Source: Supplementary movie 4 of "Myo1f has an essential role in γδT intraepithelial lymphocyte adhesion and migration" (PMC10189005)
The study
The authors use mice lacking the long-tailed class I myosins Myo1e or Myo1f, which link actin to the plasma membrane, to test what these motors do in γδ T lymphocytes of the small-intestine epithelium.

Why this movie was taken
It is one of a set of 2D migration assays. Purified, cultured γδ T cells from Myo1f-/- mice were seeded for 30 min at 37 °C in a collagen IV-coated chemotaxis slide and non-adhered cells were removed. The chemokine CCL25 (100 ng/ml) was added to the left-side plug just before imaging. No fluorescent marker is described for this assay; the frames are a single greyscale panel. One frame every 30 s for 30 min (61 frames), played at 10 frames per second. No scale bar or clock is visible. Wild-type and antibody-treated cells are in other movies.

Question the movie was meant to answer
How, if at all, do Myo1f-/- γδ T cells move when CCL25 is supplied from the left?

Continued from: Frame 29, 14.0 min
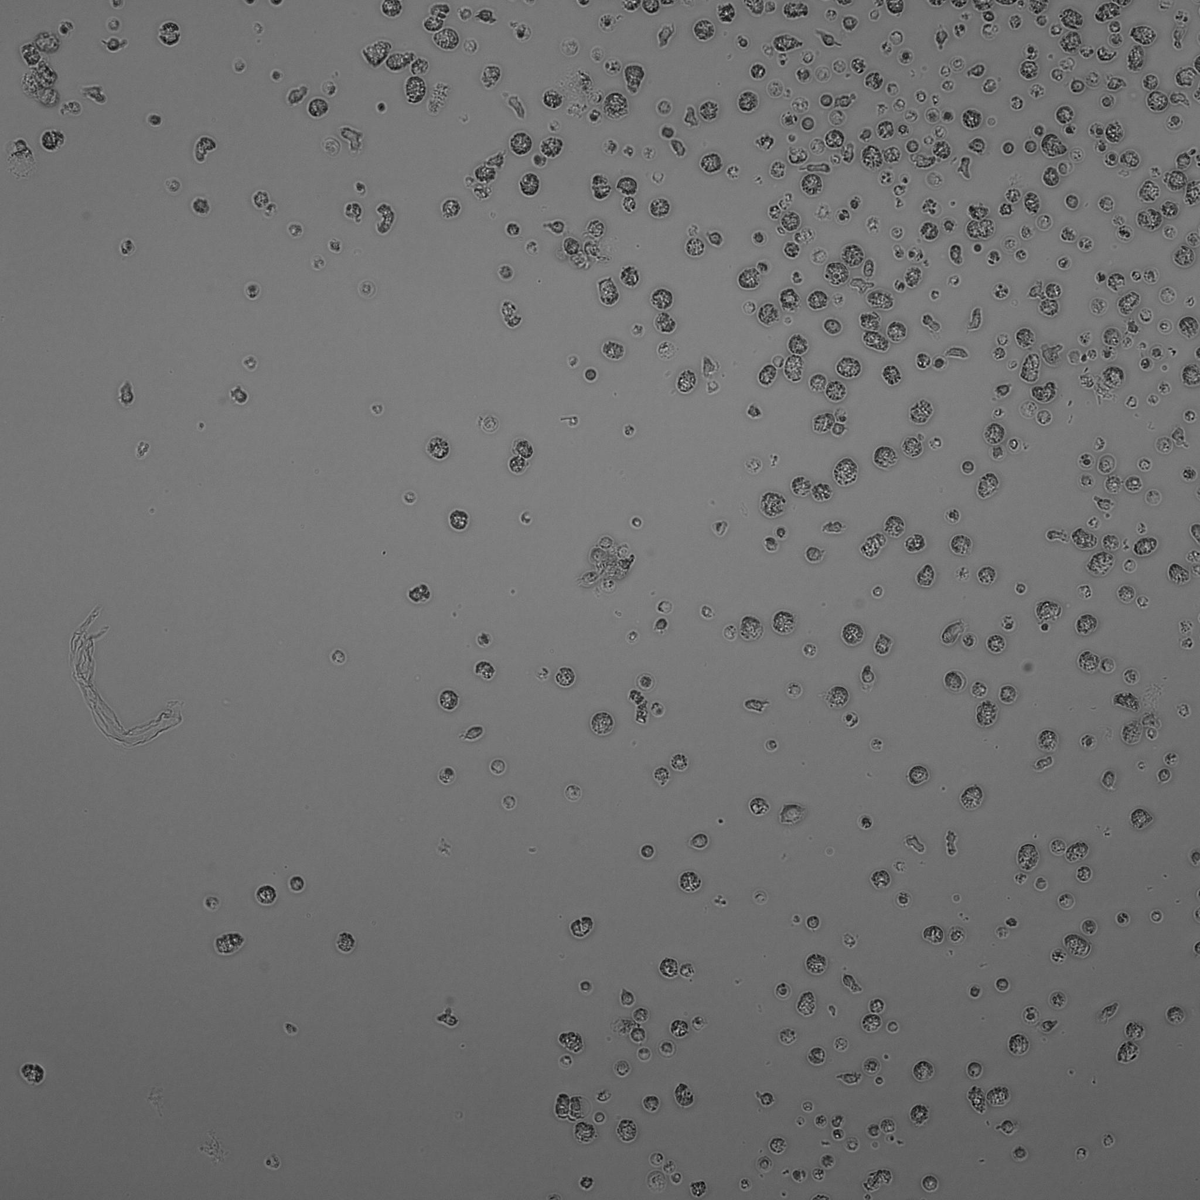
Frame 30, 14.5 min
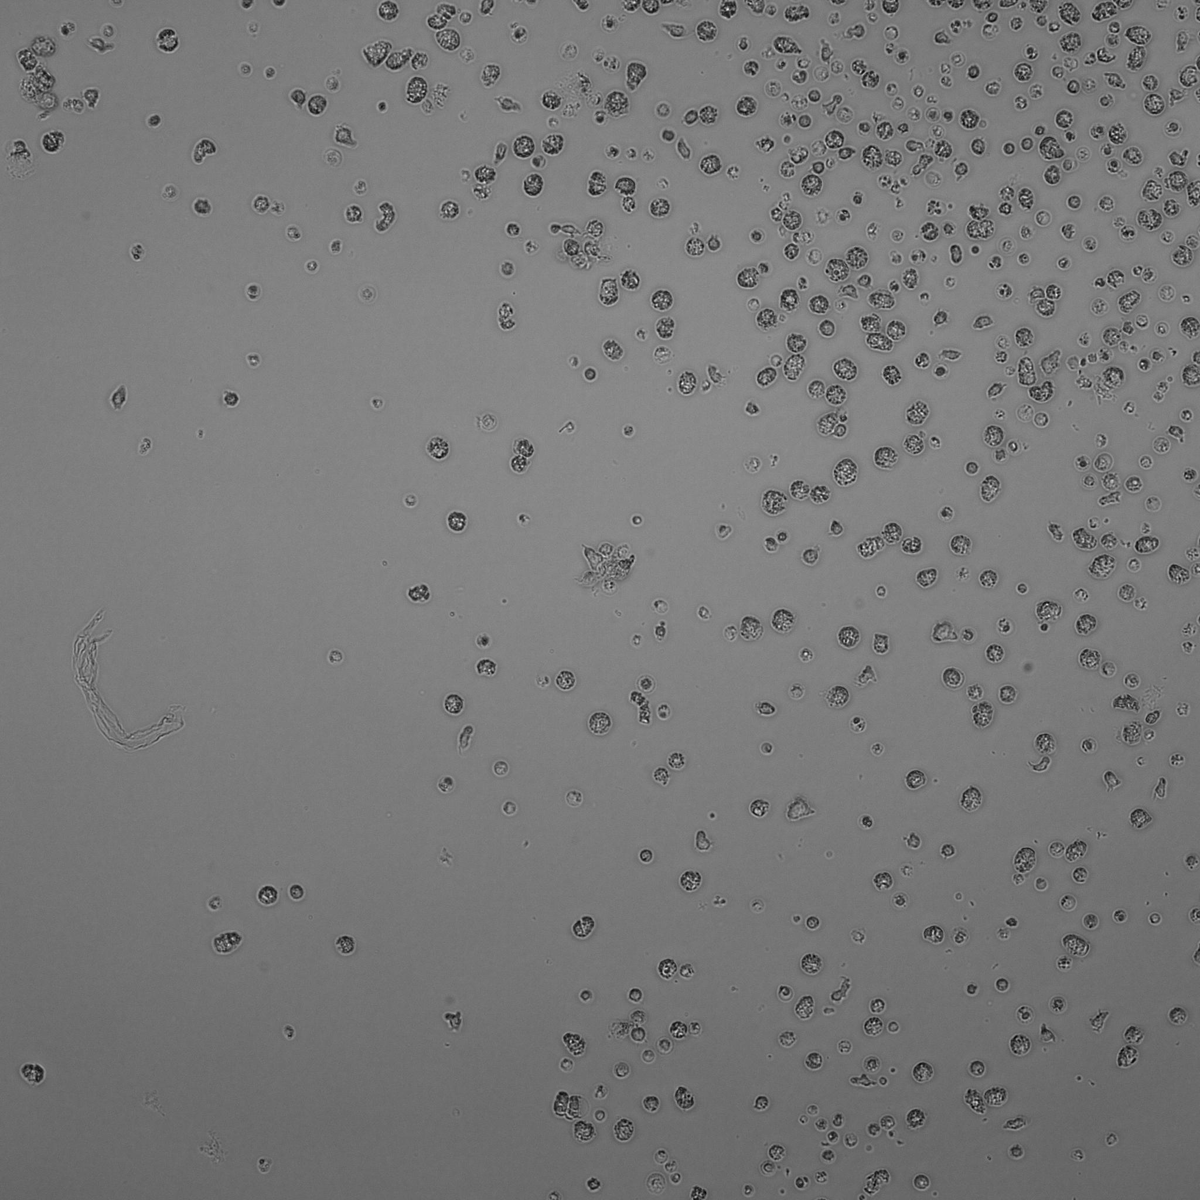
The motile Myo1f-/- cells go on converting single long axes into broad, many-cornered outlines and back, and most change shape or orientation more than position. The lens-shaped cell beside its round partner spreads into a thin-edged triangle and shifts slightly away from CCL25, continuing its cycle of rounding and respreading. A dense-region spindle also splays into a triangle, while two neighbouring elongated cells below it shorten, one to a sphere, and a round cell nearer the CCL25 side lengthens. Protrusion, probably Rac-driven, and contraction are thus at different phases in neighbouring cells, which argues against one synchronised response to the chemokine.

On the sparse side, the teardrop sharpens into a pointed spindle and edges toward CCL25, while another cell moves away. The fibre slips only slightly away, so the spindle's advance is probably active. The central clump keeps extending toward the CCL25 side, with a new pointed process, but also spreads elsewhere; 30 s is too short to call this steering.

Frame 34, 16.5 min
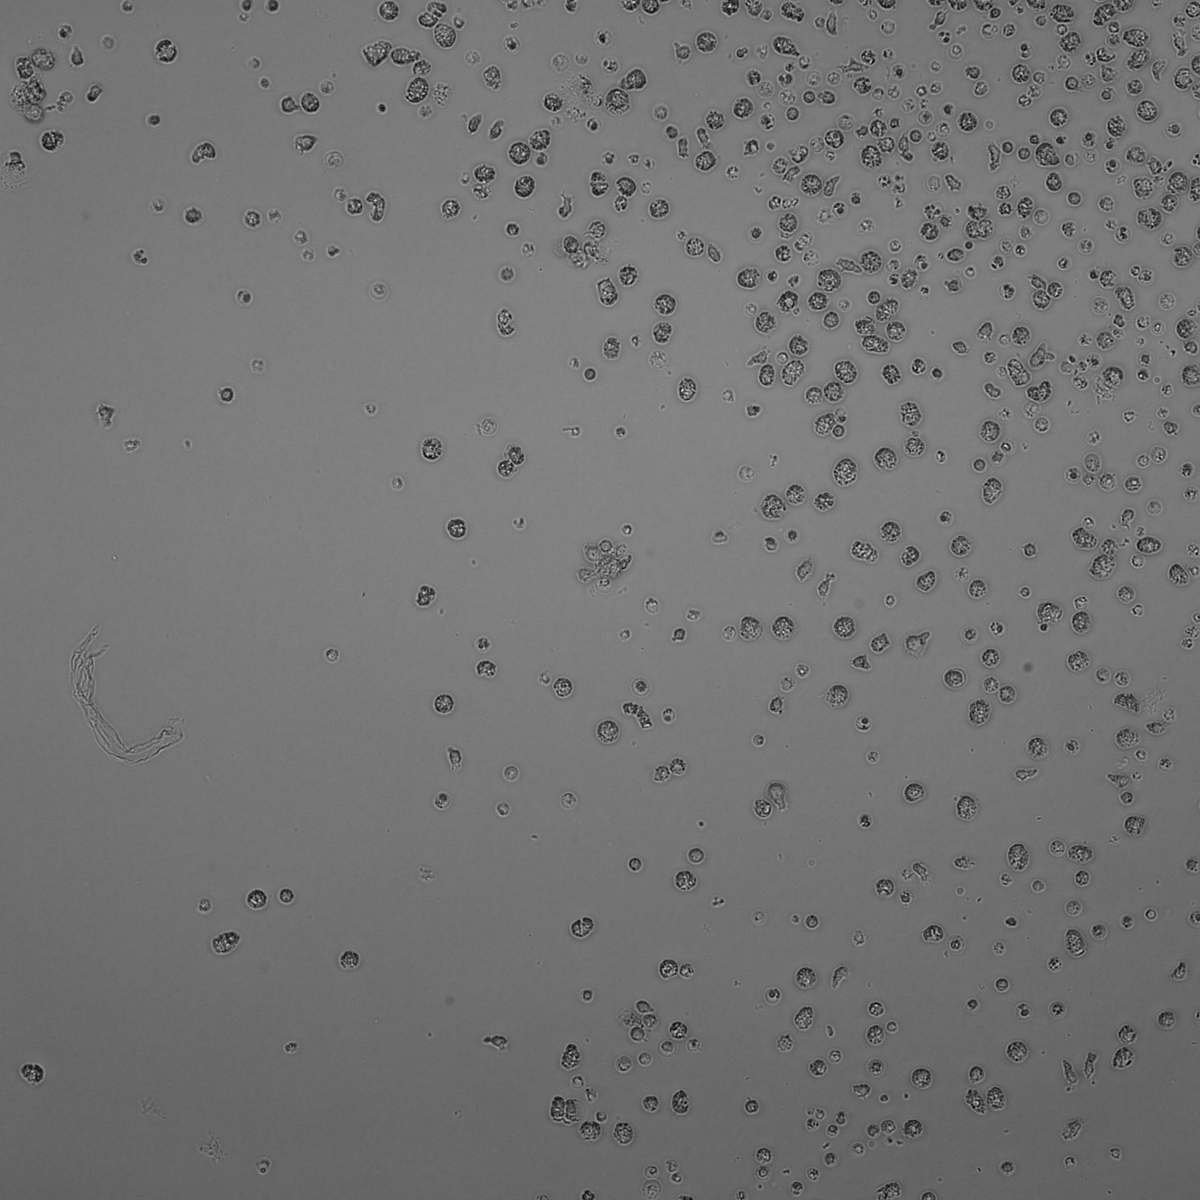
Some of these Myo1f-/- cells now hold a course for two minutes, so persistent crawling does not require Myo1f, although their headings still differ. In the dense region, a tapered cell travels steadily across the field by about two body lengths, while a round neighbour becomes angular and then elongated. Near the sparse lower edge, a small cell crawls a similar distance away from CCL25 and ends with a drawn-out body.

Other cells go toward CCL25. A tapered cell near the upper sparse side leaves a nearly stationary pale neighbour behind. The cell that had spread from a lens into a triangle reverses its slight retreat and returns to its round partner as a tailed teardrop, and another triangular cell near the front also gains nearly a body length and grows a single tail. Several round sparse-side cells also slip slightly that way, so drift may add to these moves but cannot account for the separations.

The central clump withdraws its pointed process and becomes compact, so that extension was again transient rather than sustained steering.

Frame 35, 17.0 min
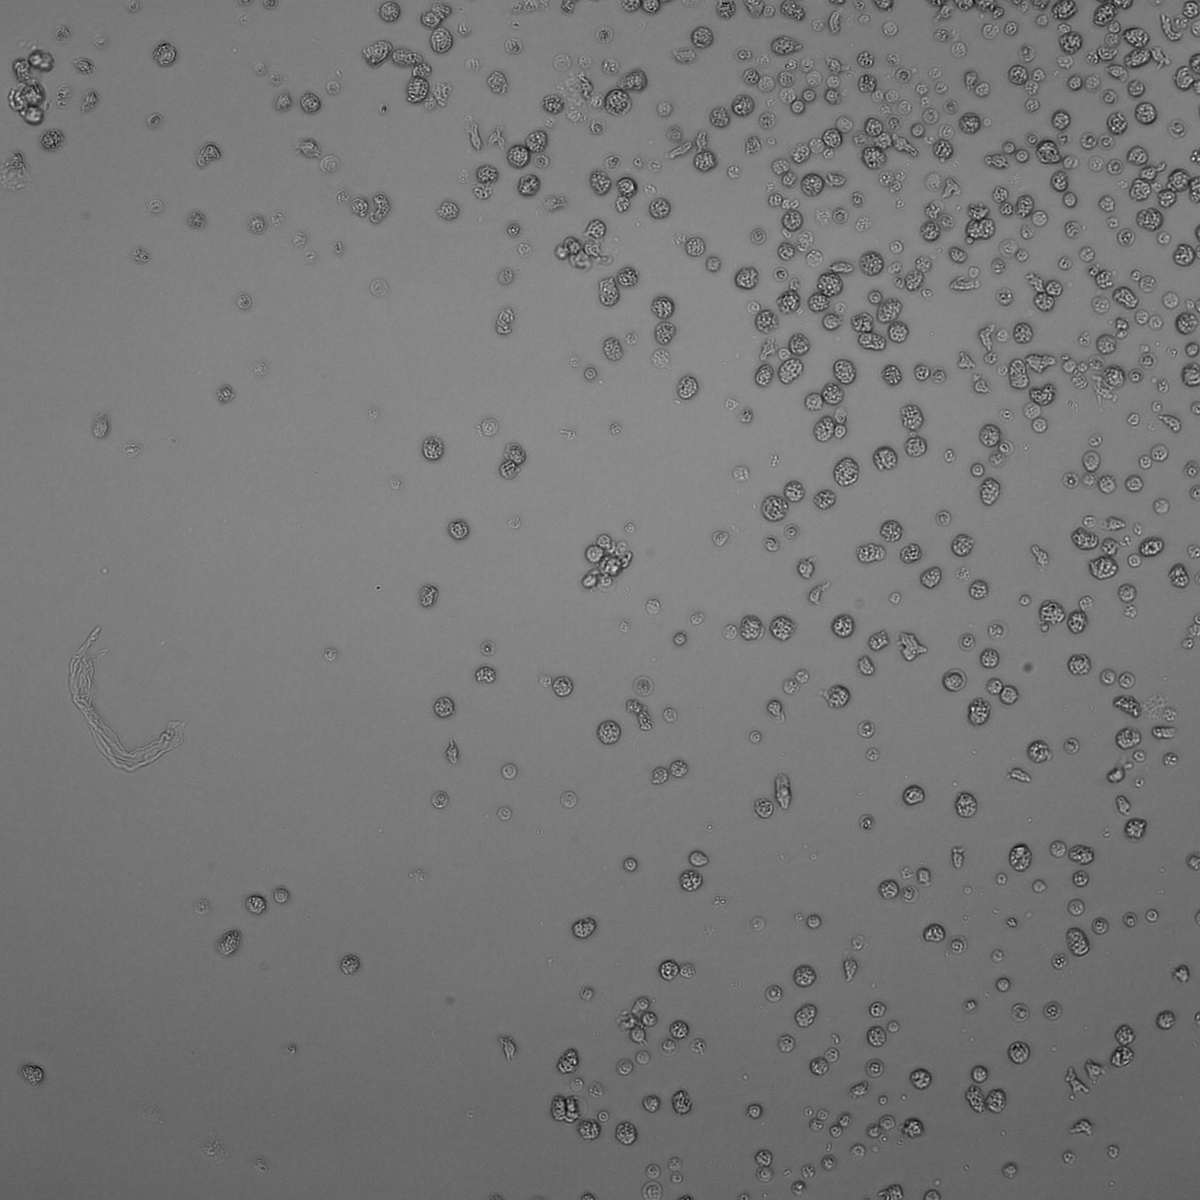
These Myo1f-/- cells mostly turn on the spot over this half minute, rebuilding their fronts with little net travel. The tailed teardrop near the front of the dense region loses its single tail and splays into a branched outline. The teardrop beside its round partner stretches into a spindle aligned across the field. Higher up, a lens-shaped cell touching a round one contracts into a sphere, while a small oval deeper in the crowd draws out into a slender spindle. Two spindles near the lower edge become many-cornered. Probably, new actin protrusions compete with existing ones while contraction erases others, each cell on its own clock.

On the sparse side, the small cell that had crawled away from CCL25 continues slightly that way as its long axis swings across the field. The fibre and most round cells barely shift, so these are active changes. They share no heading toward CCL25.

The central clump withdraws a side lobe, but refocusing partly explains why its members now look rounder.

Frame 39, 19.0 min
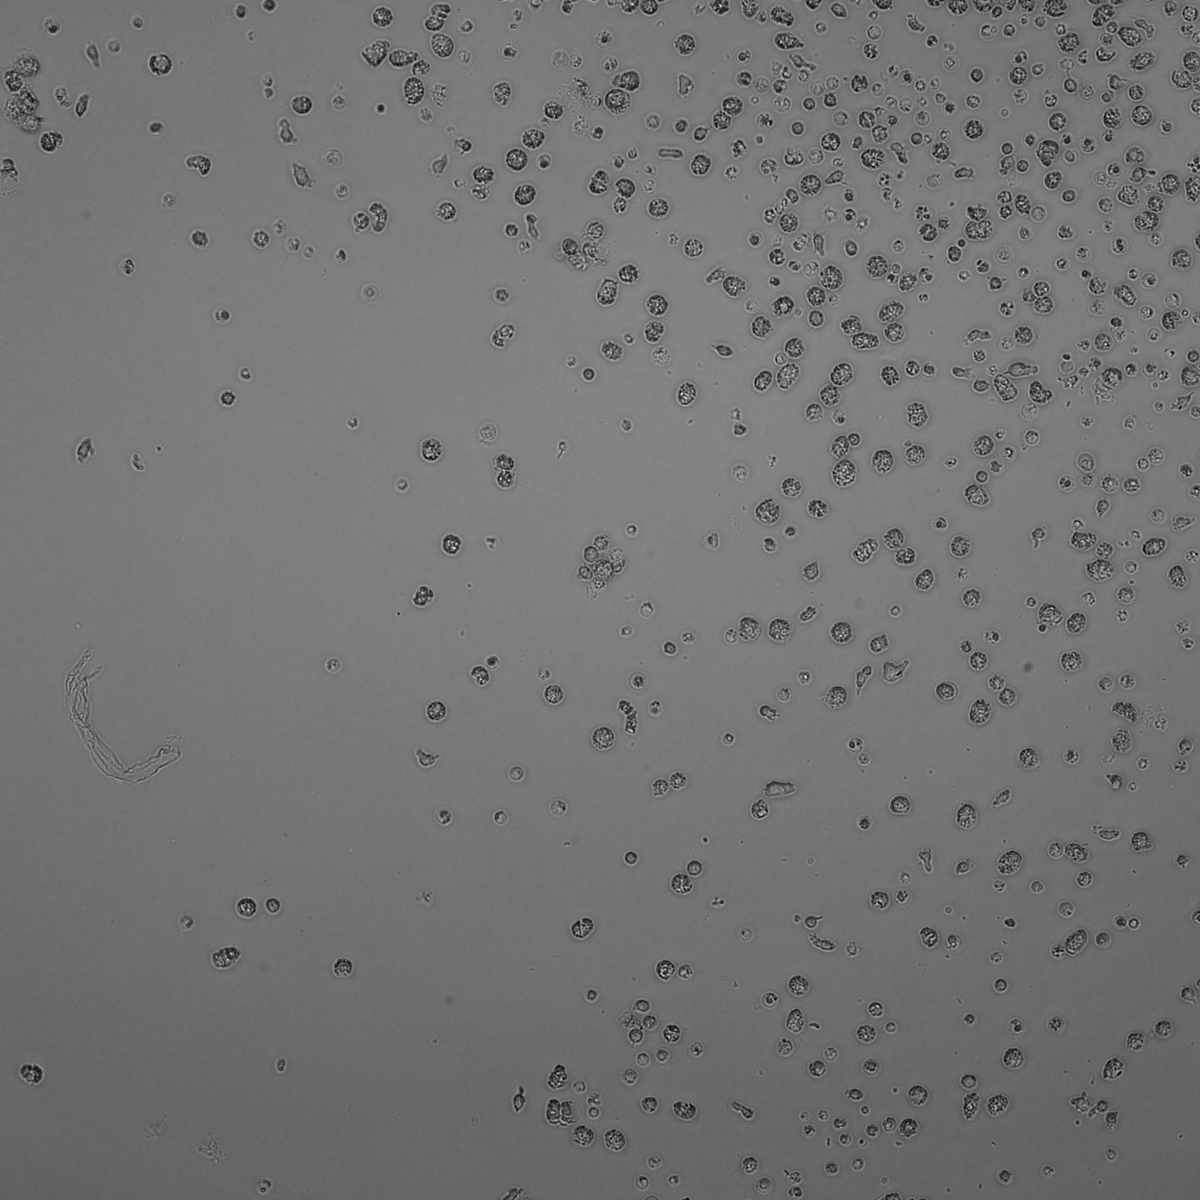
Several Myo1f-/- cells now move toward the CCL25 side, and at least one does so steadily. At the edge of the dense region, a tapered cell leaves the large round cells and crawls roughly two body lengths toward the chemokine, becoming a small teardrop, while those cells shift only slightly. A sparse-side slender cell also moves about a body length that way, bending into a crescent. Gripping and actin-driven protrusion can therefore sustain movement toward CCL25 without Myo1f, but that does not show gradient sensing.

Other cells disagree. The small cell near the lower edge keeps crawling, now mainly across the field and slightly away from CCL25. The spindle touching a round partner swings its axis parallel to the gradient without advancing, and the branched cell resolves into a tailed shape, probably as contraction removes losing fronts.

The fibre and many round cells slip slightly across the field and toward CCL25, so drift favours small gains. Darker cells reflect refocusing, not death.

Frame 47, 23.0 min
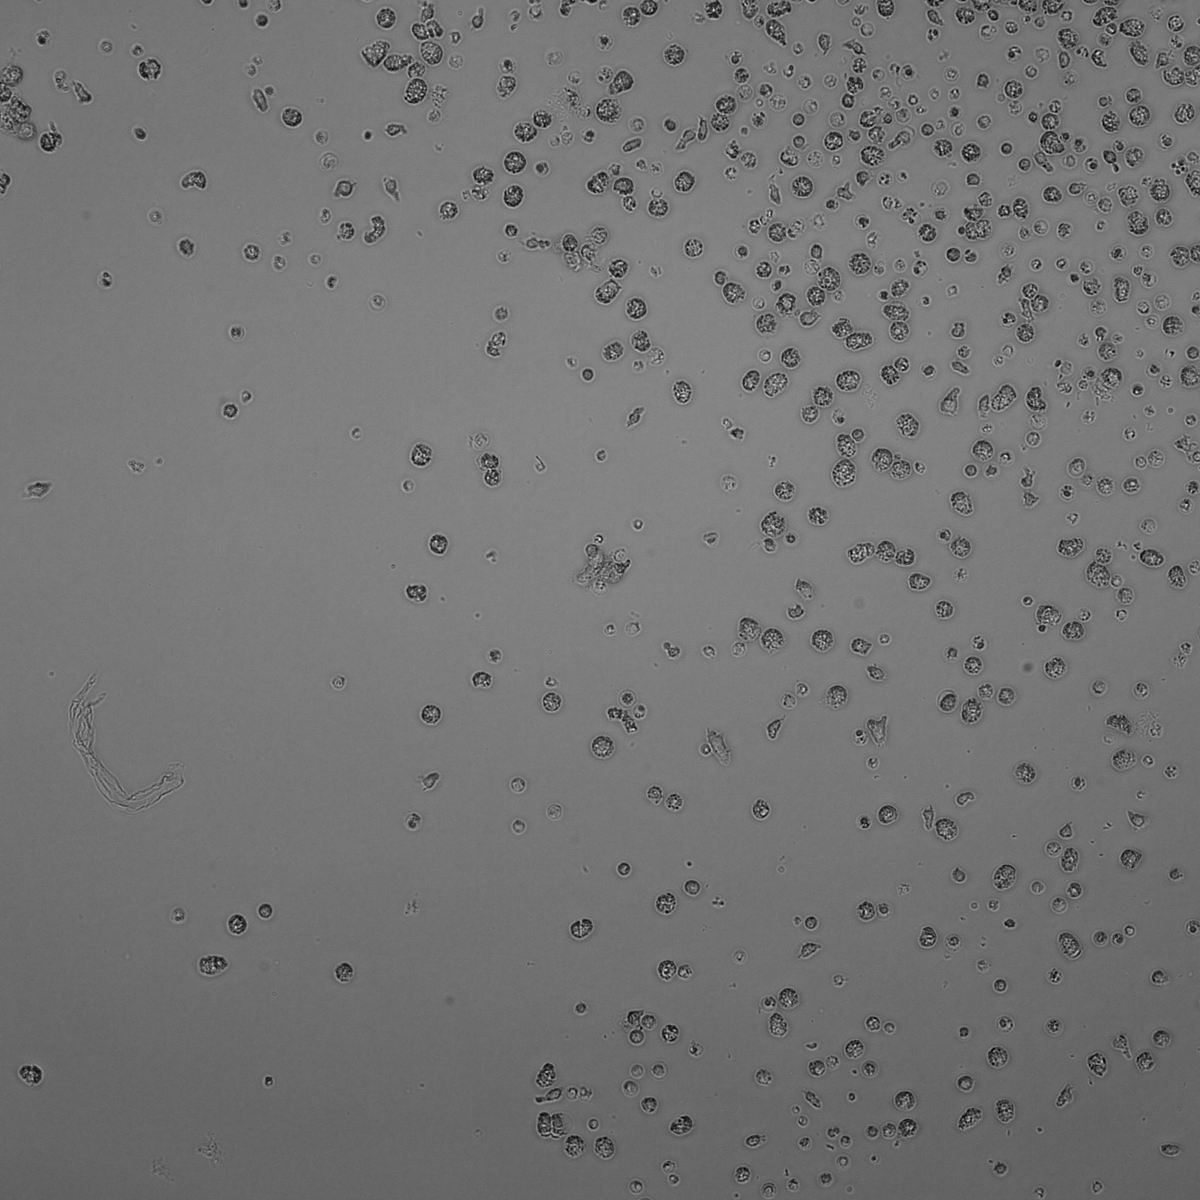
Some Myo1f-/- cells now crawl persistently toward the CCL25 side, showing that a front and rear can stay coupled for minutes without Myo1f. The small teardrop that had left the large round cells continues obliquely that way for about four body lengths, stretching into a spindle and passing a round cell that hardly moves. The spindle long paired with a round partner finally leaves it, travelling about two body lengths toward CCL25 while opposing the fibre's across-field drift. A tapered cell far on the sparse side, which has worked its way toward CCL25 since about 10 min, goes about two body lengths more, beyond the small shifts of its neighbours. Integrin grip probably now turns actin protrusion into steady traction.

This is the strongest hint of directional bias so far, but a few persistent random walkers could produce it. One small lower-edge cell appears to move away from CCL25 to join large cells, and the crescent compacts, shifting mainly with the drift. The central clump loosens and spreads without advancing. Many sparse-side round cells slip slightly toward CCL25, so passive transport still favours small gains.

